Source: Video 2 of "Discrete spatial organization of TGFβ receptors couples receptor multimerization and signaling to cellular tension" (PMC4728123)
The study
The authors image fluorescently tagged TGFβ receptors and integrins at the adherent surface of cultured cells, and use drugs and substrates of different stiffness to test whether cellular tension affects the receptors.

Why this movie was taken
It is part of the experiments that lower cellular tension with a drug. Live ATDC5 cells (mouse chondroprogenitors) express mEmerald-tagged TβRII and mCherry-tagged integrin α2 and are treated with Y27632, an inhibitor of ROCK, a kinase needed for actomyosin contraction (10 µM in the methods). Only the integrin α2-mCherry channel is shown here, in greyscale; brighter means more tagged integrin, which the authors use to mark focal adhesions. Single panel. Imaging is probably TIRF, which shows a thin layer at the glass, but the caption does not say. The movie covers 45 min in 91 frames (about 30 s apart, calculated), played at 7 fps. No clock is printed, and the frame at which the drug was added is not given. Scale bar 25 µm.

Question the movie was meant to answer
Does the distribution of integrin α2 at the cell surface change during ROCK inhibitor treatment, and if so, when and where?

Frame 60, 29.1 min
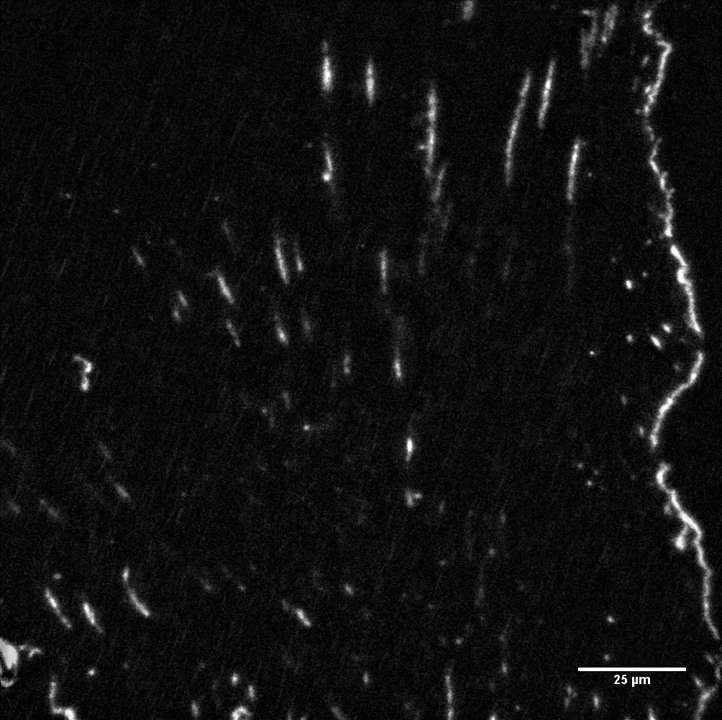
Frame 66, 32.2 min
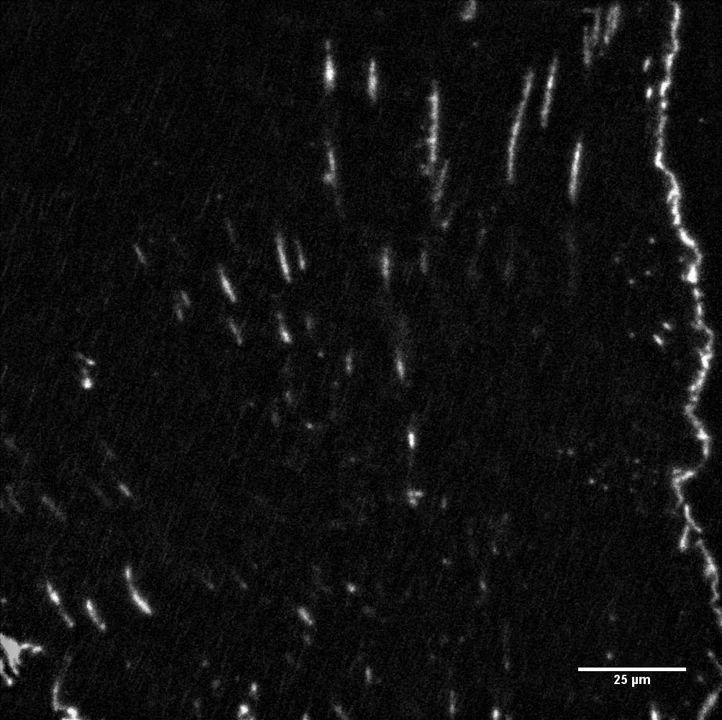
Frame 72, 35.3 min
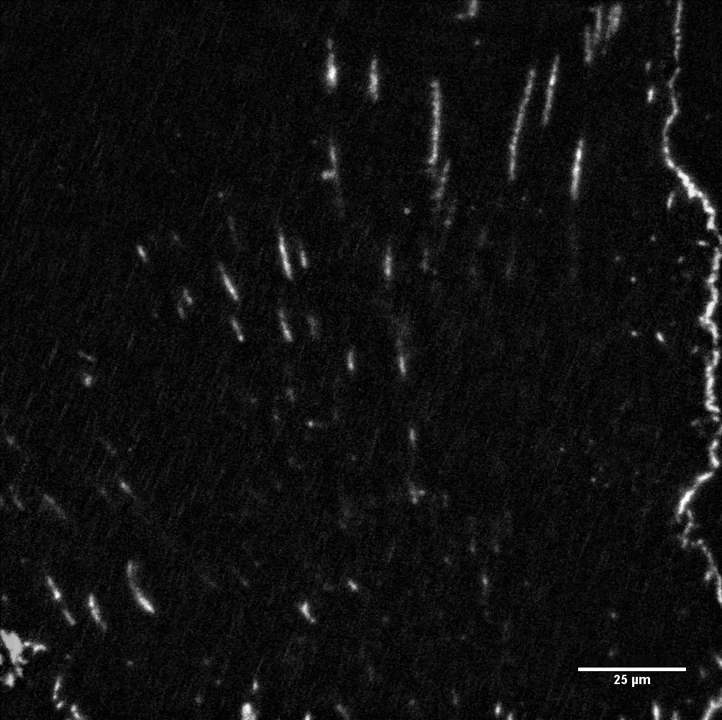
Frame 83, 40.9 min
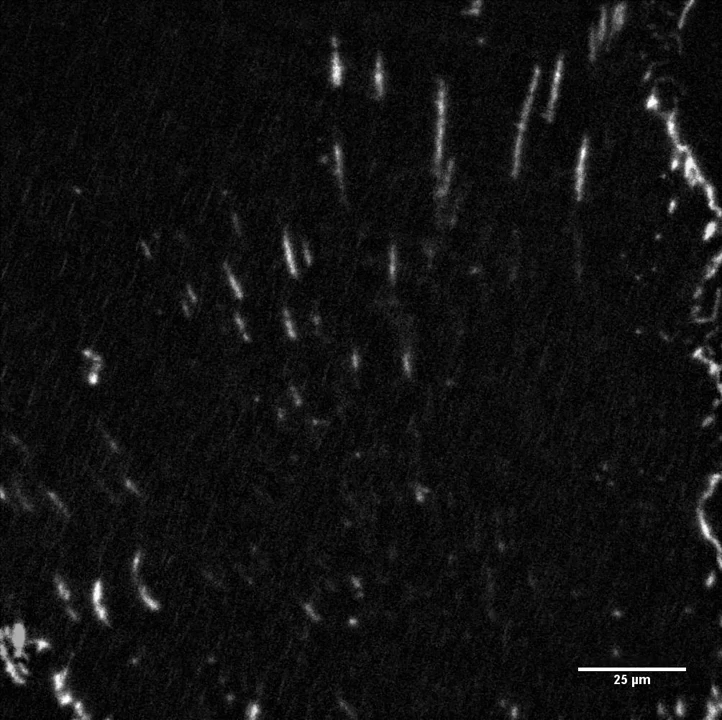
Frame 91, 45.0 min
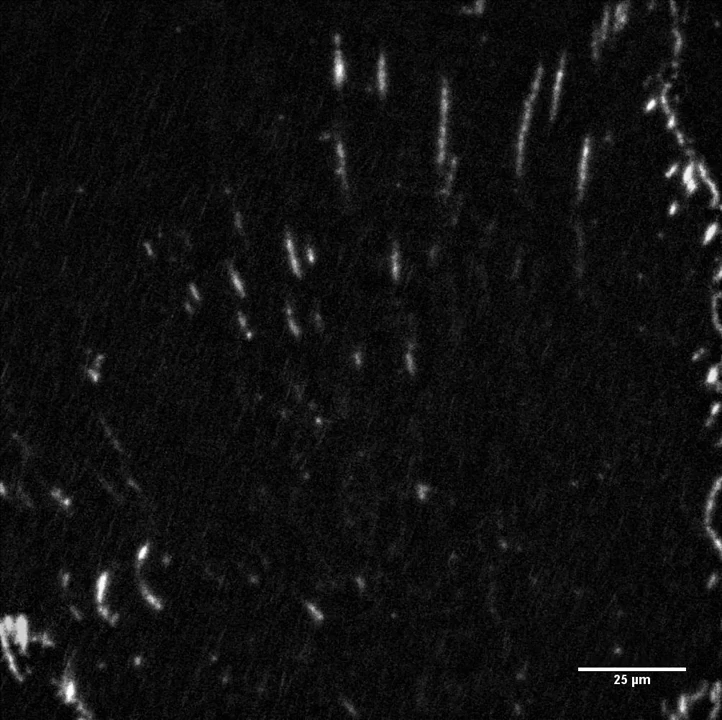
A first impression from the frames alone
Late change in both cells towards compact, brighter adhesions. Seen: after about 37 min the upper cell's thin rim stalls, part of it pulls back, and compact contacts brighten on its shoulder, becoming short streaks lying across the edge. In the same period a lower-left streak and marginal contacts in the lower cell brighten. Earlier contacts behind the front mostly faded. Inference: the cells may be regaining traction despite the drug, through residual or ROCK-independent myosin activation (for example MLCK or MRCK), or through falling drug activity. The similar timing in two cells would favour a shared cause, but it has not been measured.

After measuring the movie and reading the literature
A few late bright contacts, no cell-wide recovery
Near the end of a 45-minute treatment with a tension-lowering drug, 7 of 59 measured cell-to-glass contact sites brighten while most fade, and similar contacts had already formed at about 9-17 minutes, so this one movie does not show the cells recovering from the drug.

The claim was that after about 37 min in Y27632 both cells shift towards bright, compact adhesions, perhaps because traction returns. The decisive tests cannot be run: no force, actin or myosin was imaged, there is no untreated control, and Videos 1 and 3 show the same cells. Everything below is one field.

The brightening is real but limited. Seven of 59 bright loci rise more than 1.5-fold late, 17 fall below 0.67 and the median is 0.85. Three of the seven lie on the right edge, next to or just below a stretch that pulls back from frame 73 and leaves thin fibres. A lower-left streak and the nearby margin rise by factors of 2.5 and 2.1. Background and reference adhesions are steady enough to exclude focus or display scaling as the main cause.

The shift is not established. Most of the right front leaves view as the stage drifts. Where visible, one stretch slips back and another advances until about frame 85. Similar contacts formed during an earlier pull-back at frames 20-36, with similar lengths. The lower-left margin had brightened before, at frames 51-56, and the sites were chosen because they brightened.

Local contact turnover during edge cycles is my preferred reading, but its own test is mixed. Contacts fade beside an advancing edge and hold beside a still or receding one. Yet only 18 of 37 peak, and 15 of 38 appear, at a still or receding edge, against about a third expected from edge behaviour overall. The edge finder failed one of its controls and most late contacts could not be scored. So fading behind an advancing edge is suggested; formation at a stalled edge is not shown.

One streak at the lower left keeps its outer end, grows about 6 um inward and turns about 29 degrees from around frame 45. It is the only convincing case among 18 tracked streaks; 16 stay within 8 degrees. It is a single event with an untested cause.

Published work already covers the general behaviour: small peripheral adhesions under myosin-pathway inhibitors, adhesion growth with 75% less tension, growth linked to edge cycles, and new adhesions in both advance and retraction. In a check phosphorylated myosin was still falling between 30 and 180 min, which argues against recovery at 40 min. The source paper reports disassembly within 15 min and an unspecified peripheral reorganisation; its Figure 6 shows neither edge nor time course, and the Discussion does not mention these events.

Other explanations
1. Cell-wide late return of traction (first reader). For: steps at frames 80, 82 and 83; two old inner streaks brighten. Against: 52 of 59 loci do not brighten more than 1.5-fold; early precedent; margin already bright at frames 51-56; 16 of 18 old streaks hold their angle. Probability about 0.12; direct test (force or phospho-myosin) cannot be run.
2. Focus or display scaling as main cause. Against: stable late background and references, change confined to some sites. About 0.05. It does make early-to-late raw brightness comparisons unsafe.
3. Membrane folding or thickening at the margin. For: green rises about 2-fold with red in the lower-left margin box. Against: A, C and LL2 are compact streaks or spots. About 0.2, as a contributor.
4. Site-specific turnover unrelated to edge motion. For: near-baseline birth and peak counts and brightening of inner streaks. Against: faster fading beside an advancing edge. About 0.25.
5. For LL2 only, a changed local pulling direction as its neighbourhood reorganises. For: the turn starts by about frame 45-54. Against: 1 of 18 streaks; no actin channel. About 0.5. These readings can overlap.

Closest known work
Nearest: PMC12386929 (opened). Same: under myosin-pathway inhibitors including Y27632, old adhesions shrink and small peripheral ones persist; new small ones form under blebbistatin; lifetimes lengthen. Differs: vinculin in 3T3, U2OS and A549, hours. It reports that phosphorylated myosin is still high at 30 min, 3% at 180 min and higher by 360 min, which speaks against recovery at 40 min.
PMC3726642 (opened): with graded Y27632, adhesion growth rate is constant at 75% less tension; but at 10 uM in U2OS for 1 h adhesions are near diffraction-limited, which differs from the 3-6 um contacts here.
PMC4167701 (opened): b3-integrin filopodial adhesions mature only beside cycling lamellipodia; ML-7 suppresses this. No Y27632 or ROCK experiment was found in the passages.
PMC2535565 (opened): new adhesions appear in both advance and temporary retraction, with no correlation to retraction; this agrees with my near-baseline birth count (15 of 38).
PMC4195943, PMC3940853 (listing only): MRCK as another source of contractility.
Left as new: only the case (integrin a2, ATDC5, Y27632) and one rotating, inward-growing streak.

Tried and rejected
Lifetime by birth time: late births are censored and contacts touching the rim are missed. Edge tracing in a check failed and was discarded; the replacement recovers the early retraction in rows 110-170 (601 to 590) and the late levelling in rows 170-200, but fails in rows 60-100 before frame 72, and most late contacts have no edge speed, so it cannot test the late events themselves. Some values in it are large jumps. Upper-row values at frames 79-87 in a check were not used. Raw early-to-late brightness was not compared for edge contacts because gain changes and early pixels saturate. Step detection always finds a step, so agreement at frames 80-83 was not taken as a test. The idea that contacts form where the edge stalls was weakened by a check. The idea that inner streaks in general rotate was rejected by a check, and my earlier statement that the neighbour LL3 curves in the same way did not hold.

